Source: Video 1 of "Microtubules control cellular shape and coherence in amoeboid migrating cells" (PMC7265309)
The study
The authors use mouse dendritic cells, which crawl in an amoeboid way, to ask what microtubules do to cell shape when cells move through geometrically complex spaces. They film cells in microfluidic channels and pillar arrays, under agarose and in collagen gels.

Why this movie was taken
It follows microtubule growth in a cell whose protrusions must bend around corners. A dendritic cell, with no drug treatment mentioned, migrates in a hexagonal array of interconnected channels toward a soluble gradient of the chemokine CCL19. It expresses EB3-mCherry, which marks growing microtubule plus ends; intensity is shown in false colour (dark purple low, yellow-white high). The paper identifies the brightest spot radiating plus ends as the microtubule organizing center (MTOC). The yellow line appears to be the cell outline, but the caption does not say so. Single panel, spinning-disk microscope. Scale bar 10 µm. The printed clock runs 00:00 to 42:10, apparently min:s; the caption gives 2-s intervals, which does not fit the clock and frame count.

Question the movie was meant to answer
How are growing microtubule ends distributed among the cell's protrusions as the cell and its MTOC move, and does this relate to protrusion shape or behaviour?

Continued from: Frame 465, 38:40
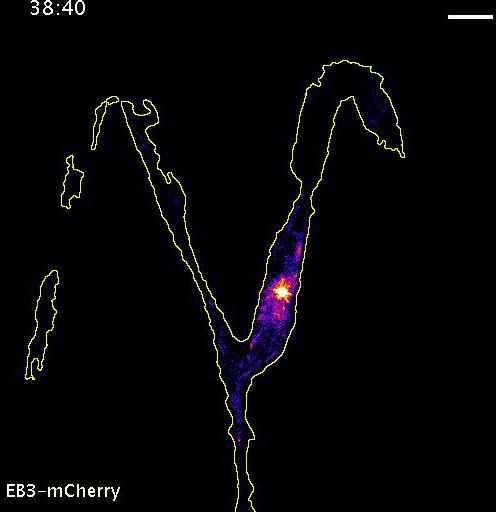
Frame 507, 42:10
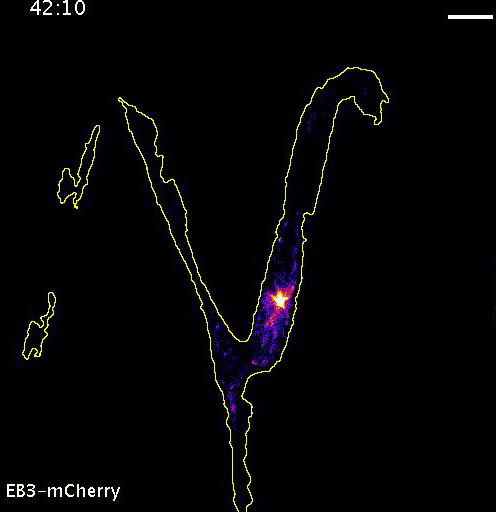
The cell, or a second one behind it, keeps emptying the branch beyond the near corner. Its tip barely moves until 39:50, then withdraws roughly 8–9 µm, while the EB3-poor bulge lengthens into a smooth column whose front advances about 6 µm toward the MTOC, mostly by 41:00. The neck there opens to nearly 5 µm, so it no longer restrains the flow, yet EB3 still ends abruptly at that boundary. A border with a second cell would explain this. But the branch's own EB3 also used to end abruptly against this zone, so a sharp edge need not be a cell border; a nucleus could fill part of the column, which at about 40 µm is probably too long to be nucleus alone. One cell or two remains open.

The MTOC moves just under 2 µm toward the lower junction. Growing ends reach deeper into the lower arm around 39:50–40:25, then fall back.

The hooked arm's stump joins the nearer of the far limb's pieces at about 40:00–41:00, then separates, while the farther piece shrinks; none carries detectable comets.

Across the movie, growing ends concentrate around the MTOC and do not visibly pass either corner. Comet-poor arms both extend and retract, so scarcity alone does not predict retraction here.

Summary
This dendritic cell spreads through several channels while its microtubules grow outward from one MTOC. EB3 marks only the growing ends, whose comets move at about 0.2–0.35 µm/s on the printed clock, close to the mean of about 14 µm/min reported in HT1080 cells (PMC8606533). The MTOC travels roughly 20 µm toward the lower junction, mostly by 05:10, with an EB3 file trailing along the wall. It drifts back about 5 µm by 17:50, then edges closer to the junction by 42:10, never passing it. Growing ends fill the central segment, reach the lower arm intermittently (strongest near 06:50), and slowly gain ground in the hooked arm's base until about 20:30.

The hooked arm advances until about 10:50 with almost no EB3 at its tip, then thins; its outline opens at the distant corner from 24:10, closes only briefly afterwards (26:30, 29:50, 34:45, 40:00), and leaves separate pieces at 42:10. The branch beyond the near corner empties from about 22:00, faster after 33:40, as an EB3-poor column moves toward the MTOC. Actin-driven extension and actomyosin contraction probably power these changes, but neither is labelled. Whether all parts belong to one cell remains unresolved.

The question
The movie answers this partly. The distribution is clear: growing ends concentrate around the MTOC and are scarce in distant protrusions (00:00, 06:50, 17:50, 27:30). Their reach varies without much MTOC movement, as between 06:50 and 08:30. It also relates to shape. Comets travel some 50 µm from the MTOC down the straight lower arm, yet those heading for the near corner, only about 40 µm away, stop at or before it, and those in the hooked arm stop about 16 µm or more short of the distant corner. Bends may therefore limit growth, although comets do turn at the lower junction and narrow necks or a cell border could also stop them.

The link to behaviour is not clear. The comet-poor hooked arm extends (01:20, 08:30), yet it later thins and separates (10:50, 27:30, 42:10). The branch beyond the near corner loses its few early comets and retracts (22:00–42:10). Scarcity therefore accompanies both outcomes. It may favour eventual retraction or breakage, but one cell, uncertain cell boundaries and dimming EB3 cannot establish cause.

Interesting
1. Growth rises and falls on either side of a nearly stationary MTOC (06:50–15:20). The cell may locally alter microtubule stability or nucleation while sampling paths. I am fairly sure of the fluctuation, because the lower arm dims while the opposite file brightens (06:50–08:30); focus changes could contribute. Counting comets on each side in three-dimensional movies, with labelled tubulin, would test it.

2. An EB3-poor column advances behind the MTOC and keeps a sharp boundary even when its neck is wide (33:40–42:10). It could be a second cell, or one cell with a nucleus filling part of the column. The branch it comes from once held comets running both ways with no visible MTOC (01:20–06:50), which fits non-centrosomal growth or a separate cell. I am confident of the boundary, not its cause. Membrane and nuclear markers, or photoactivating a cytosolic protein on one side, would distinguish them.

3. The MTOC moves in bursts while an EB3 file lags along the wall (02:30–03:40). Rear contraction or dynein pulling could drive this; I am confident of the bursts but unsure of the force. Imaging myosin, acutely inhibiting each motor and cutting the trailing file by laser would help.

